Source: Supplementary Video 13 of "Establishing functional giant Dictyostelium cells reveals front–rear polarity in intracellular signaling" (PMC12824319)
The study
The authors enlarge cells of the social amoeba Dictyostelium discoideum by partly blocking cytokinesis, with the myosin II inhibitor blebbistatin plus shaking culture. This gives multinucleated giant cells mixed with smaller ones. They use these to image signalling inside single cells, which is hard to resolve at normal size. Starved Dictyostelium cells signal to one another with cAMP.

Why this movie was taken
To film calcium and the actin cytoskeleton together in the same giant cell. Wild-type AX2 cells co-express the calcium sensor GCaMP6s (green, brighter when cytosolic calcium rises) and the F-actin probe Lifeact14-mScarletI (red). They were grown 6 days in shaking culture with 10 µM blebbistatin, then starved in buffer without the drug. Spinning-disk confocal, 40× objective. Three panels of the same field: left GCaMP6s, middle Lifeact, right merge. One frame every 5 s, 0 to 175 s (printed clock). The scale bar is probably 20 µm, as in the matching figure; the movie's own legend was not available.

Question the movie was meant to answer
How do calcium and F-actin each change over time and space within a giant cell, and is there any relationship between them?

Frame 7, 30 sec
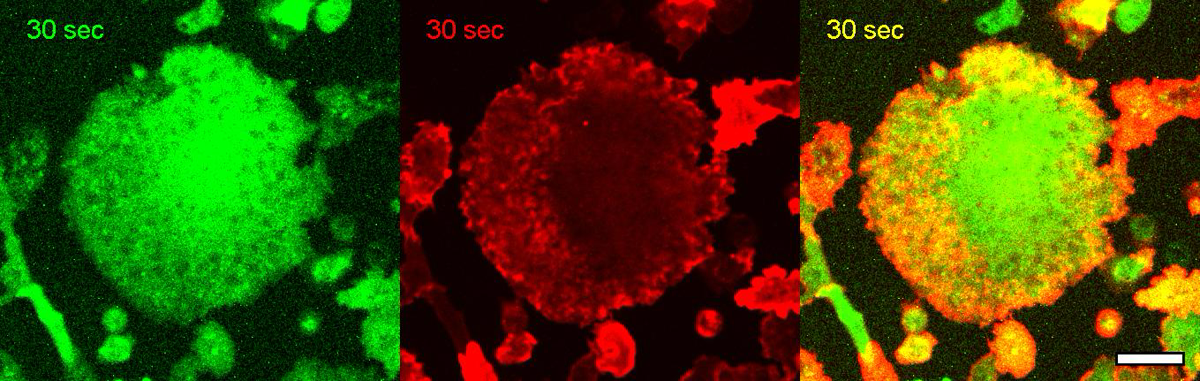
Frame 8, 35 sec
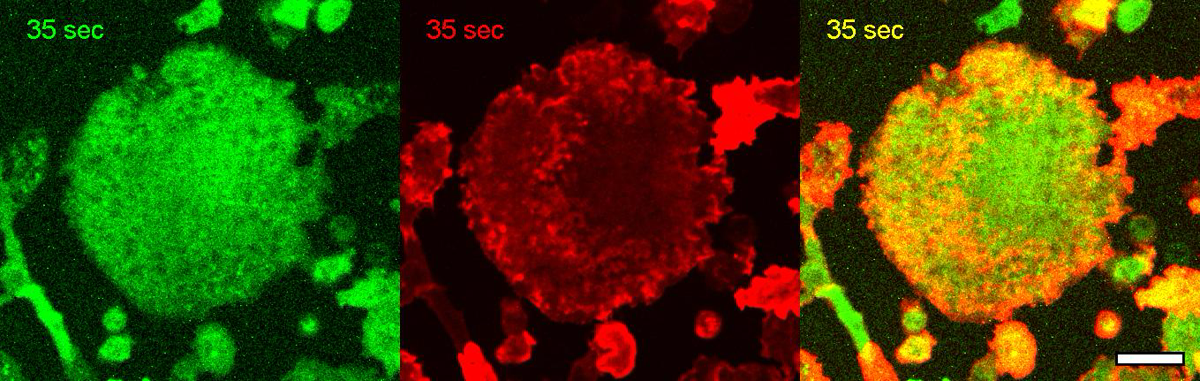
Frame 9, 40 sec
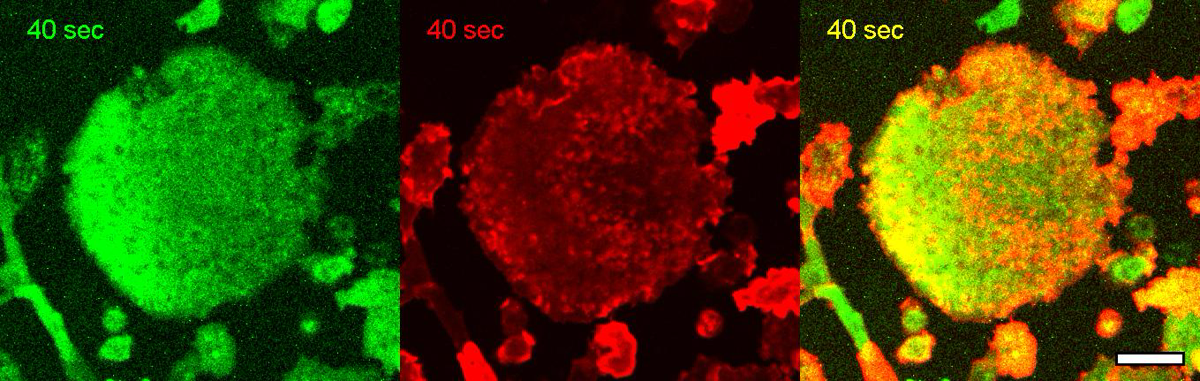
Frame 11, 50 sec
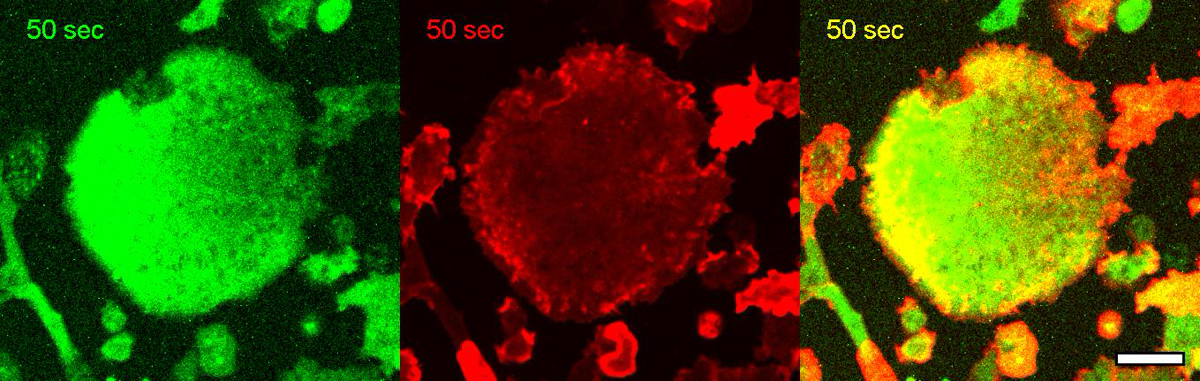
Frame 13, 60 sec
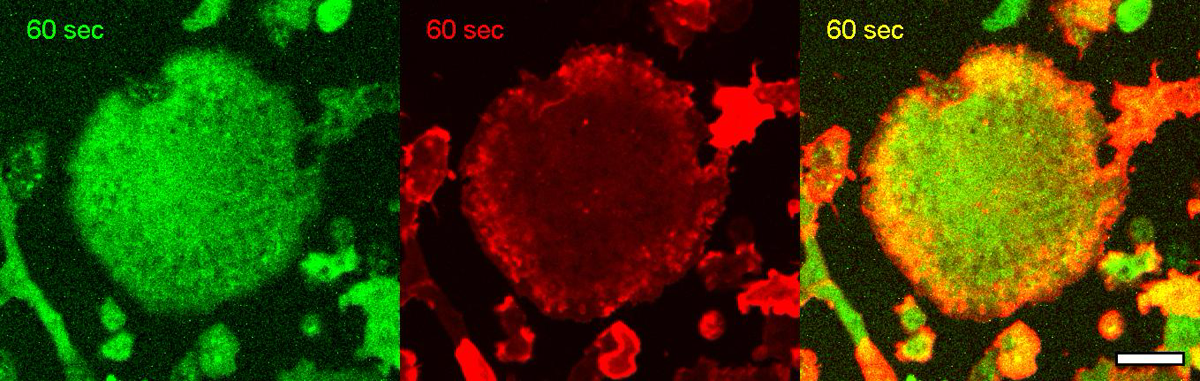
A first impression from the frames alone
Doublet: the side that recovers first refires about 25 s later, and the second wave fails across the last-recovered interior. Seen: the left margin has cleared by 30 s, rises slightly at 35 s and nears saturation at 40-45 s, while the right interior, calcium-high until 30 s, rises only weakly and late. The second rise still runs along the lower margin to the lower right. No third event follows up to 175 s. Established: excitable media are refractory after firing. Inference: a recovery gradient left by the first transient shaped the path of the second. The notes report two other giant cells firing twice about 25 s apart, so this may be a reproducible two-phase response and not a rhythm.

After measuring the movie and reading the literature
Second calcium wave avoids last-recovered side of cell
In one giant amoeba cell the calcium signal fires twice about 25 seconds apart, and the second firing fills the side that calmed down first but barely enters the side that calmed down last; the paper already plots most of this, and why it happens is untested.

A starved giant Dictyostelium cell fires two calcium transients about 25 s apart. The first reader saw the second fill the left and lower side and fail in the right interior, and proposed that a recovery gradient left by the first shaped the second. The decisive test, paired cAMP pulses, cannot be run on these movies, so cause is untested throughout.

Seen, in one doublet of one cell: calcium falls as a sweep from the left (about 26 s) to the right interior (about 36 s). The second rise is 1.07 dF/F on the left, 1.14 at the lower right and 0.20 in the right interior, against block noise of 0.06. At the same left-right position, sites recovered by 30.6 s refire and sites recovered at 35.9 s do not. The correlation is -0.87, -0.60 after linear position, and beyond smooth random maps. But a smooth position map alone explains 84% of the rise and recovery adds under two points: one cell cannot separate the two.

Against the recovery reading: invaded sites fired a median 11.3 s after recovery, while failing sites had rested 14 s by 50 s and 19 s by 55 s beside brighter cytoplasm. That margin depends on thresholds and on a fading driver. Video 12 repeats the one-sided second wave, but its failing side had rested about 30 s, longer than the invaded side, and the correlation vanishes after position (0.04). In Video 2, clear doublets occur in 2 of 7 giant cells and 3 of 28 cell-cycles; one of four tested doublets shows a weak relation of the right sign, one has the opposite sign. A fixed refractory clock and a general doublet are therefore unsupported; use-dependent recovery stays open.

My preferred reading, at 45%, is a two-phase response whose second phase favours one side. It has its own difficulties: the front here rests on a centroid shift of about 2 um, the lower-right arm does not fit a straight axis, and the source says phase 2 in Video 12 began in the rear. Actin feedback adds no prediction locally, but actin timing is coarse.

The paper reports the doublet, plots the near-absent rear second peak in Fig. 7j, maps both phases in Supplementary Fig. 13 and shows another cell in Supplementary Fig. 14. It attributes the second burst to actin-wave relocation and leaves mechanism open. What it lacks is the comparison of recovery with refiring and the lower-margin arm: a small addition, from one cell.

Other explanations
1. Recovery gradient/refractoriness (first reader), about 22%. Needed tests: paired pulses (cannot be run on these movies); rest time before failure (run, against); repeat in other doublets (run, mostly against).
For: -0.87 and -0.60 partial, beyond smooth-map null; the lower-right arm; box 1 event 1 in Video 2 has the right sign (-0.38, partial -0.25).
Against: invaded blocks fired a median 11.3 s (95th percentile 13.3 s) after recovery, while failing blocks had rested 14.3 s at 50 s and 19.3 s at 55 s. The excess over the median holds for all 12 threshold pairs tried, 1.8-4.1 s at 50 s; over the 95th percentile it is small or reversed at 50 s (-0.3 to +2.5 s) and 4.7-7.5 s at 55 s, when the driving side is fading. So this is suggestive with 5 s frames. Video 12 fails more clearly. In Video 2 the other three doublets give 0.00, +0.46 and -0.13. Use-dependent recovery (longer first activity, longer recovery) is not excluded.
2. F-actin wave relocation/feedback (authors), about 17%. For: actin peaks about 30 s left, 45 s right, signals look mutually exclusive. Against: local actin time adds nothing after recovery and position (-0.02), but is coarser, so this is weak evidence.
3. Second external cAMP input from the left, about 10%. No cAMP channel; untested.
4. Phase wave at a fixed lag with fading drive, about 4%: arrival tracks recovery; not separable at 5 s.
5. Artefact (focus, saturation, sensor distribution), about 2%: same blocks respond strongly the first time.

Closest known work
Nearest, opened: PMC12824319 (source). Same cell, same doublet, maps of both phases; differs in explaining it by actin feedback. Left as new: only the block-wise comparison of recovery with refiring, and the lower-margin arm, in n = 1 cell.
PMC13696953 (opened, keyword passages): single GCaMP3 transient in normal Dictyostelium cells after uniform cAMP, peak at 12 s, back by 50 s, needing IplA; no match for 'biphasic', 'second peak' or 'refractor'.
PMC9300675 (opened, keyword passages): calcium waves across populations and slugs, IplA; no intracellular doublet in the passages seen.
Abstract only, not opened: PMC10655868 (biphasic fertilisation calcium wave, C. elegans); PMC3882242 (model in which spreading depression bypasses slowly recovering areas, same principle, other system); PMC4300085 (model of abortive calcium waves); PMC11184134 (excitable networks, refractory state).
Six searches of open papers; the older egg and oocyte calcium-wave literature was not reached.

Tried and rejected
Corrected from the first version of this report: one Video 2 cell had been counted twice. A whole-cell block count now gives 7 giant cells x 4 cycles, read with the central traces and maps: clear doublets in box 1 cycles 1 and 2 and box 3 cycle 1, weak in box 1 cycle 3. Cells A, B and E have 0 multi-peak blocks in all 12 cell-cycles; box 2 has 1, 0, 1, 0; the bottom-edge cell, cut by the frame, 2 of 11 in one cycle. In box 1 the automatic count also picks up moving edges (median gaps 70-95 s), so it is not used alone.
A check recovery times were wrong (about 60 s) for some weak left-margin blocks; replaced in a check. Checks failed on code errors. Lifeact area masks merged with neighbours: no shape claim. Video 12 intensity comes from a discrete colour map (ordinal, with a ceiling); Video 2 uses summed RGB with a ceiling and approximate masks of moving cells, so these tests are weaker than in Video 13. 'Doublets are the rule' rejected.

